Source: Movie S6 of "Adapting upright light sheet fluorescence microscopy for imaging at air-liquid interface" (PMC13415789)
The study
The authors built a holder that keeps a pocket of air inside the liquid bath of an upright light sheet microscope, and tested it on mouse salivary gland explants, human epidermal cultures and living adult Drosophila. Flies are fixed in foil with the body in air and the brain exposed to the objectives through a window cut in the back of the head.

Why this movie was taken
It is the long-term test on the adult fly brain (3-5 days old, ambient conditions, air flow through the holder). Pdf-RFP labels the small lateral ventral neurons (sLNvs), clock neurons whose dorsal terminals had mostly been compared in fixed brains at different times of day. The flies also carry a glial label (mIFP), not shown here. Each frame is a maximum intensity projection of a lattice light sheet stack (301 planes), about 6 min apart, for 606 min, corrected for drift. Greyscale is inverted: darker means more signal. Scale bar 5 µm.

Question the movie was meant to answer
Can the sLNv dorsal terminals be followed for hours in one living fly, and what, if anything, happens to their shape over that time?

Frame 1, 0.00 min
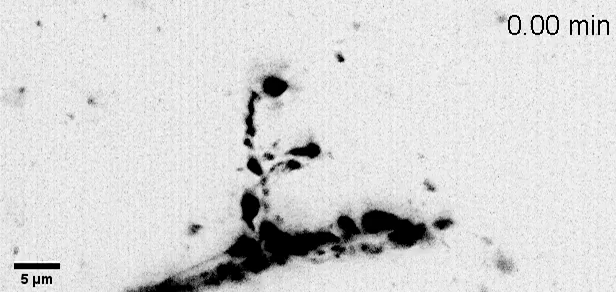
The sLNvs are pacemaker neurons, about four per hemisphere, whose axons climb from the ventrolateral brain to the dorsal protocerebrum. There, other work shows, their terminals release the neuropeptide PDF and classical transmitter, passing time-of-day information to other clock neurons and output circuits. Fixed-brain studies found these arbors more spread out around early day and more bundled at night, a rhythm tied to the clock, neuronal activity, and cytoskeletal and adhesion regulators. Because each fixed brain gives only one time point, they could not show whether individual branches grow, retract or rearrange. This experiment follows the same terminals in one living fly.

At the start, Pdf-RFP shows the axons arriving as a tight bundle that continues as a thick run of crowded varicosities. From it rises a sparse side arbor roughly 15 µm tall, with swellings up to 2–3 µm across joined by very thin necks, two short twigs ending in boutons, and a large bouton near its tip. Such swellings are probably sites where peptide vesicles and mitochondria gather, though RFP shows only neuronal shape, not PDF content or release. The arbor is already branched and beaded, but a single frame, without a stated circadian time, cannot tell whether it is expanding or retracting.

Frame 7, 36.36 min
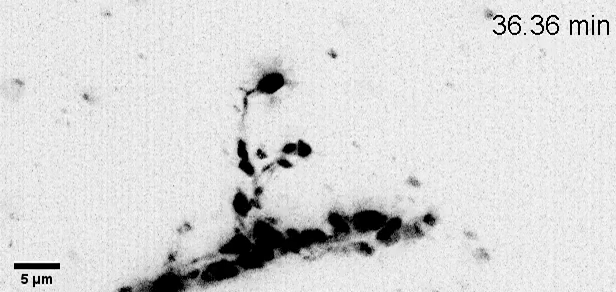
The sLNv terminals are reshaping their swellings along a largely unchanged branch skeleton. The large tip bouton, the paired side twigs and their branch points all persist, so the arbor is neither clearly growing nor retracting over these 36 min.

The fastest change is in the stalk below the tip bouton. Its beads merge into a thicker stretch by 24 min, round up near the bend by 30 min, and by 36 min leave a thin thread there, while a larger swelling sits lower, beside the branch-point varicosity. Cytoplasm and organelles probably shifted several micrometres down the neurite, as microtubule transport would easily allow, but 6 min sampling cannot prove that it is the same swelling. More slowly, the upper twig's tapered bouton divides into two rounded ones by 24 min, and a small side bud appears on the basal varicosity by 6 min and remains.

This could be normal bouton plasticity, though osmotic or light stress can also make axons bead; a surviving skeleton does not exclude that.

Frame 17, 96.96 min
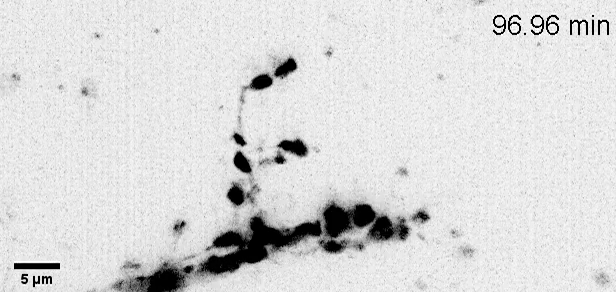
The stalk neurite keeps passing swellings back and forth, and its tip is now longer and holds two boutons. A swelling forms at the bend by 48 min as the upper branch-point bead shrinks, is gone by 54 min, and a larger one is there at 61 min. By 66 min the tip bouton tapers into a thickened, beaded stalk. A swelling sits at the bend at 78 min and mid-stalk at 84 min; by 97 min the stalk is a thin thread again, with one bouton near the bend and another about 2 µm beyond the old tip. Two-way transport of cytoplasm or organelles could explain this, but the sampling cannot prove identity. The tip's advance could be local outgrowth or an elongated bouton splitting.

The upper twig's two boutons fuse by 54 min and stay lumped, so their earlier division was reversible. A fine, possibly filopodial thread, faintly present since the first frames, still protrudes from them. The basal side bud fades into a diffuse remnant, yet the main branches persist. Beyond the far end of the main run, an isolated patch of RFP appears at 79 min and fades by 85 min, too brief to call a process.

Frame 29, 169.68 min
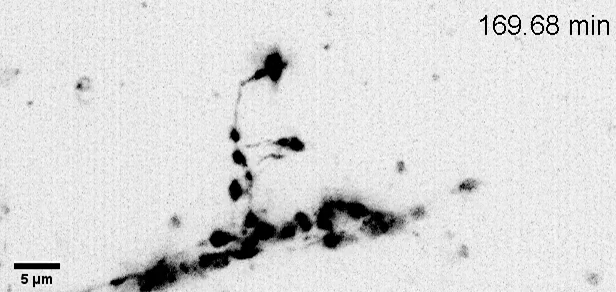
The sLNv terminals appear to send a fine new process beyond the far end of the main run, while boutons on the side arbor redistribute volume along unchanged branches. A faint thread is detectable there from 115–127 min, reaching 7–8 µm past the last bouton. A bead fills its near part at 145–164 min, and by 170 min a larger swelling sits about 2 µm farther out. Outgrowth followed by filling would fit, but an existing thread too thin to hold detectable RFP is not excluded: in explanted brains, cytoplasmic RFP misses thin protrusions that a membrane marker reveals (PMC13561074).

At the tip, the outer bouton shrinks by 109 min, the pair becomes one tapered club by 115–121 min, and the tip draws back about 2 µm by 127 min. From 139 min the club swells and reaches out again, ending about 2 µm farther from the branch point than at the start. The tip therefore advances, retreats and re-advances, largely through bouton reshaping. Its stalk stays a thin thread.

The lower twig's bouton gradually empties to a faint thread, losing a swelling but not the twig. The branch-point varicosity extends a tail along a thin neurite at 145 min, and a separate bead lies there by 170 min, probably as cytoplasm or organelles move. In the main run, round varicosities become a continuous arch, through fusion or overlap in the projection. Changes differ between neighbouring branches, which argues against uniform swelling, though local stress remains possible.

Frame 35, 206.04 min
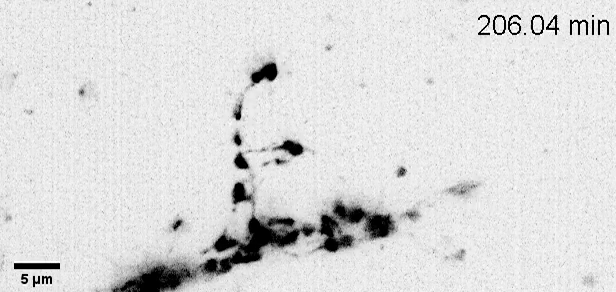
The sLNv terminals now put out what looks like another short process, this time at the arbor's base. Beside the base of the side arbor, a short, beaded thread emerges from the main run by 194 min, reaches about 4 µm and ends in a small bouton by 200 min, then lies as a thicker rod along the run by 206 min. Such speed fits actin-driven, filopodium-like extension followed by cytoplasmic filling, though a thin existing neurite filling with RFP-bearing cytoplasm would look similar. At the far end of the main run, the recently appeared process keeps its swelling, joined to the last bouton by a faint thread, so it is more than a brief flicker.

Elsewhere, swellings keep exchanging volume on a stable skeleton. The tip club rounds into a ball by 194–200 min, then becomes smaller and two-lobed as a bead appears in the stalk below, probably material leaving the bouton. The bead on the thin neurite is gone by 176 min, returns at 200 and vanishes again by 206, consistent with intermittent transport. The main run's arch separates into round varicosities by 182 min, so its apparent fusion was reversible. The lower twig remains mostly emptied but attached.

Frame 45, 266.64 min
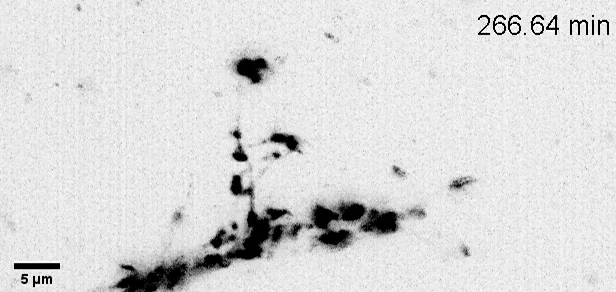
The sLNv arbor begins a fine extension beside the incoming bundle, while swellings elsewhere keep exchanging volume. From the small bead on a thin process there, a thread becomes clear at 261 min and reaches about 4 µm beyond the bead; before about 240 min no comparable thread can be seen. Filopodium-like outgrowth would fit, though filling of an existing thread is possible. The swollen process beyond the main run's far end persists.

A bead on the upper twig at 218 min enlarges by 224 min, nearer the stalk, and reaches the branch-point varicosity by 236 min; by 248 min only a faint thread remains. This net movement, about 1.5 µm in 18 min, is far slower than typical motor runs, so it was probably a drifting cytoplasmic swelling or cargo that often paused.

The tip bouton draws back about 1 µm by 218–230 min, extends a blunt arm and a thin spike by 236 min, retracts the arm by 248 min, and ends large and three-lobed after a sideways shift of about 1 µm. Actin-driven protrusion would fit. Its stalk is now barely detectable, perhaps from thinning or emptying; a break is not shown.

The candidate process at the arbor's base rounds into a knob by 218 min and elongates again by 266 min, weakening the case for sustained growth there. The lower twig appears to join the thin parallel neurite, not the stalk.

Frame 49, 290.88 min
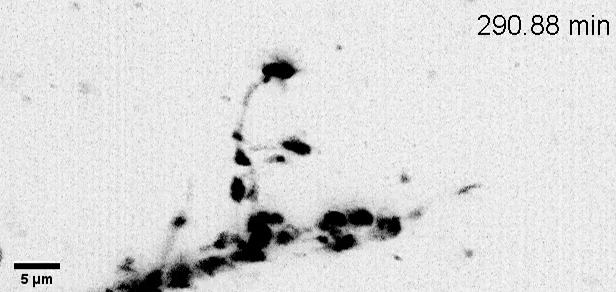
The tip bouton is swinging sideways, and its stalk bends and lengthens to follow. After its opposite shift before 267 min, it advances in every frame, nearly 3 µm in 24 min relative to the branch point, but ends only about 1.3 µm beyond where it lay at 261 min. The beads at the stalk's base barely move, so whole-brain drift cannot explain this, but the upper twig's bouton shifts up to 1 µm the same way, so shared tissue movement may contribute. Actin-driven crawling with neurite extension, or pulling by neighbouring tissue, could account for the rest. The bouton compacts, becomes two-lobed, stretches and ends oblong. The stalk is again a continuous thread from 273 min, so its near-disappearance at 267 min was thinning or weak signal, not a break.

The upper twig's bouton shows a short spike at 273 and 285 min but not at 279 or 291, consistent with transient filopodia probing without forming a branch. Beside the incoming bundle, the bead darkens, probably by local filling, and the fine thread beyond it is again traceable for about 4 µm at 285 min. The candidate process at the arbor's base rounds up and ends merged with the main run in projection, further weakening the case for lasting outgrowth there.

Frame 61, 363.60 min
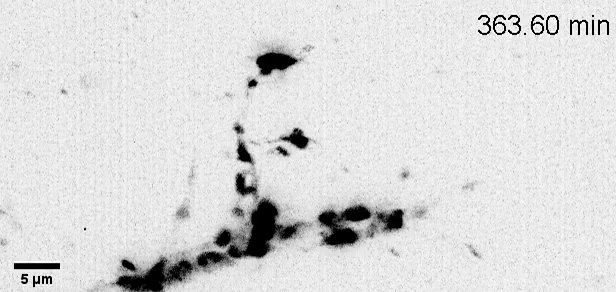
A fine process beside the incoming bundle keeps lengthening, from about 5 µm beyond its bead at 303 min to about 7 µm by 364 min, while another empties: the swelling beyond the main run's far end fades from 309–321 min to traces by 345–364 min. It fades in place rather than drawing back, so emptying or thinning is likelier than simple retraction. The tip bouton's sideways advance does not last: it swings back about 1.5 µm by 309–315 min, forward again by 327, then varies within about 1 µm. Beads appear on its stalk at 303, 339–345 and 358–364 min, consistent with intermittent transport.

At the base of the arbor, the main run forms a peak where the thin parallel neurite enters by 303–315 min, while the neighbouring lobe shrinks. By 327 min the peak is a rounded column, and it stays large to 364 min. Cytoplasm probably pooled there, though overlapping axons could contribute.

At 339 min the lower twig briefly fills into a continuous thread that appears to reach the basal varicosity, crossing the parallel neurite; this revises the earlier suggestion that it joins that neurite, although projection could hide the true junction. The twig then fades again, while the basal varicosity keeps a side bridge and becomes hook-shaped. The bead near the incoming bundle is dim at 351–364 min, but its process remains.

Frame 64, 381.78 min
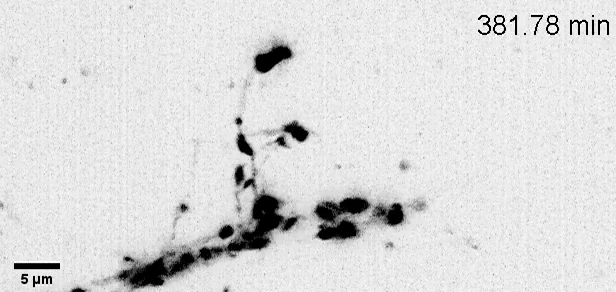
The sLNv terminals are breaking large swellings into smaller ones while the arbor keeps its layout. The column at the arbor's base, the largest recent swelling, comes apart: its foot is a separate, flattened varicosity along the main run by 376 min, and by 382 min a rounded upper lobe sits on a narrower neck. The column was therefore a reversible pooling of cytoplasm, or several neighbouring varicosities overlapping in projection, not a new branch.

The basal varicosity's hook also resolves, its side bridge becoming a distinct bead beside the parallel neurite by 376 min. Below the varicosity, a thin thread toward the main run becomes traceable, probably its own neurite.

The tip bouton seems to trade volume with its stalk: the stalk bead is absent at 370 min, when the bouton bulges downward, present at 376 and gone again by 382, although its route cannot be proved. Near the incoming bundle, the thin process regains a compact bead, so its earlier fading was not loss, and its thread stays at about 7 µm beyond the bead. The swelling beyond the main run's far end is no longer detectable, so the gain there was temporary, at least in RFP-filled volume.

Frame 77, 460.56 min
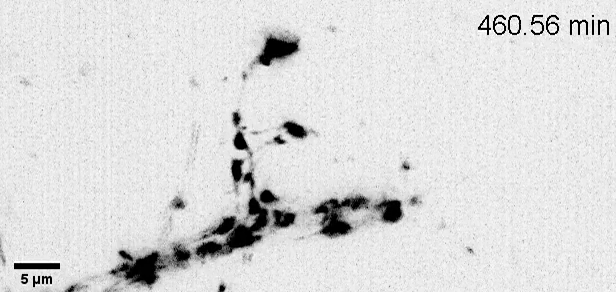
The fine process beside the incoming bundle reaches its greatest extent so far, which favours real growth. Its end lies about 7 µm beyond its bead at 382 min, 8–9 µm by 406–418 and slightly over 9 µm by 461. Since 261 min the end has advanced about 2 µm per hour, even though the thread's brightness rises and falls, so better detection alone is unlikely. Progressive filling of an existing thread is still possible. Swellings appear along it at 400, 412 and 448 min, suggesting that material moves through it.

At the arbor's base, the column's upper lobe stands apart as a round bouton by 394–406 min, beside a smaller swelling where the parallel neurite enters. They crowd together again by 448 min, but at 461 min only a much smaller bouton remains beside a slim foot. The column therefore probably comprised at least two structures, and the bouton has lost volume, perhaps into the main run, although its route is not visible.

The tip bouton tapers into its stalk at 394 min, bears short, thin spikes at 406, then becomes two-lobed and finally wedge-shaped. It ends roughly 1 µm farther from the branch-point varicosity, partly through shape change. The upper twig's bouton compacts into one oval by 424 min and mostly stays so, with a brief spike at 442.

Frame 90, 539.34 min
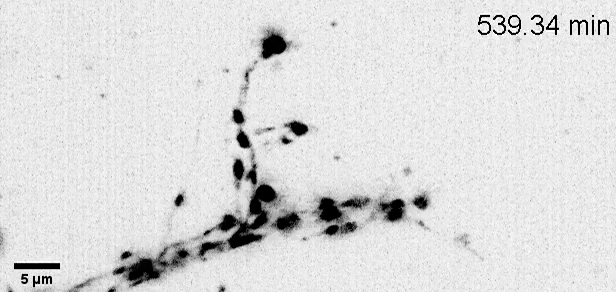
The sLNv terminals pool and re-divide cytoplasm at the arbor's base, so the small bouton's earlier volume loss was reversible. It joins its foot by 473 min, forms one large swelling at 485–515 min, is briefly distinct at 521, merges again, and separates by 539 min as a round bouton about 2 µm wide, clearly larger than before. Overlap may exaggerate the mergers, but not the regrowth.

The tip bouton rounds up and keeps the position it had at 461 min, neither advancing nor giving up that gain. Its stalk gains a bead at the bend by 497 min, is thick from bend to bouton at 515–527, then is fainter there but filled farther down by 539. This suggests material leaving the bouton, though direction is unproved.

The fine process beside the incoming bundle stops lengthening and holds at about 9–10 µm beyond its bead, so its extension was a bout rather than open-ended growth. At the main run's far end, the last bouton darkens by 527 min. A thin streak reappears at 491–509 min where the swollen process had faded, so that process may persist nearly empty. A separate fine process below it, with a weak swelling, is clearer at 539; traces since the start favour filling or better detection over growth.

The basal varicosity sends bridges toward the parallel neurite at 473–485 min, then becomes a smoother oval.

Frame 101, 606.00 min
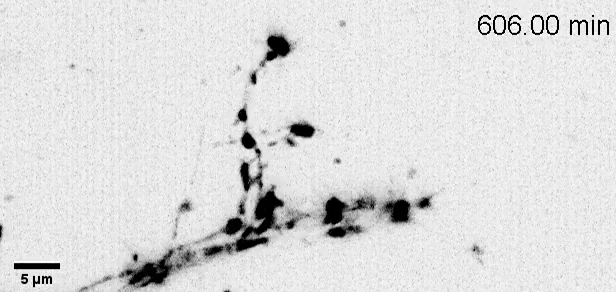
The sLNv terminals are still remodelling after 10 h, mostly by reshaping swellings on a persistent branch plan. At the arbor's base, the round bouton merges with its foot by 558–564 min, sprouting a pointed arm, stands apart as an oval by 582, and ends irregular and spiky. The basal varicosity sends a bridge to the parallel neurite at 551–564 min, retracts to an oval by 582, then forms prongs and ends slim with two fine cross-links. Actin-driven protrusion would explain these reversible contacts, although projection cannot prove that they touch or fuse.

The tip bouton arches at 594 min and is compact at 600–606. A bead sits in its stalk at 594, is absent at 600 and back at 606, consistent with intermittent transport. A neighbouring main-run swelling largely empties by 551 min and does not refill. The fine process beside the incoming bundle remains about 9–10 µm long where traceable, though fainter, so it outlasts its growth. A fine thread opposite the upper twig at 594–606 min may be a new filopodium.

The main run and incoming bundle now hold roughly half of their initial strongly labelled area, while the tip bouton has kept its size. Local reversible change argues against generalised degeneration, but slow volume loss, partial bleaching or stress in the main run is not excluded. One fly without circadian time cannot establish a daily rhythm.

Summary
The sLNvs are clock neurons whose dorsal terminals pass time-of-day signals to other brain circuits, mainly through swellings along thin axon branches. Over 606 min, these terminals kept a recognisable branch plan, continually reshaped the swellings on it, and apparently extended fine processes. Pdf-RFP shows shape and filling, not peptide release.

Two fine processes stand out. One appeared beyond the main run's far end by 115–127 min, reached 7–8 µm, swelled by 170 min and faded by about 370. The other, beside the incoming bundle, was first clear at 261 min and lengthened from about 4 to 9 µm by 418–461 min, about 2 µm per hour, then held. A shorter candidate at the arbor's base, at 194–206 min, did not persist as a distinct branch.

Stalk beads rearranged between 6-min frames, and a bead on the upper twig travelled about 1.5 µm toward the branch point at 218–236 min. The tip bouton advanced and retreated repeatedly and swung sideways, nearly 3 µm at 267–291 min and partly back by 315. The lower twig emptied by 170 min but stayed attached, refilling briefly at 339. At the arbor's base, a column formed by 327 min, divided by 382, then its parts repeatedly merged and separated. Cytoplasm or organelle movement and actin-driven protrusion probably contribute, but neither was labelled.

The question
The movie clearly answers the first part: sLNv terminals can be followed for 10 h in one fly, because the tip bouton, branch-point bead and upper twig remain identifiable throughout.

It partly answers the second. Boutons swell, divide, merge and move while the side arbor's main branches persist, and fine processes appear and lengthen over hours. The tip lies roughly 2 µm farther from the branch point at 606 than at 0 min, but that gain was present at 170 min, mostly lost around 220–270 and regained later, so its growth was not steady. No overall opening or bundling is clear. One fly, without stated circadian time, cannot show a daily rhythm or exclude effects of imaging.

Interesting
1. A fine process extended for over 2.5 h and then stayed. Its end advanced while its brightness fluctuated, which favours growth over better detection. Cytoplasmic RFP can miss thin protrusions (PMC13561074), so an existing thread that slowly filled is not excluded. Confidence in the lengthening RFP signal is high, in growth moderate. A membrane marker imaged beside RFP would decide.

2. Boutons behave like exchangeable reservoirs: the lower twig and base bouton lose and regain volume without losing their branches, and the distal process swells and fades in place. Apparent daily changes in arbor size could partly reflect filling. Reversibility is well supported, transport is not. Mitochondrial and peptide-vesicle markers, imaged every few seconds, would test it.

3. The main run became patchier, with a wide, sparsely filled gap beyond the arbor's base by about 330 min that remains at 606. Its strongly labelled area fell by about half while the tip bouton kept its size, so uniform bleaching alone does not explain it. Clock-related reorganisation, volume loss, partial bleaching or early injury could contribute. Reduced light exposure, timed starts and clock-mutant flies would separate these.

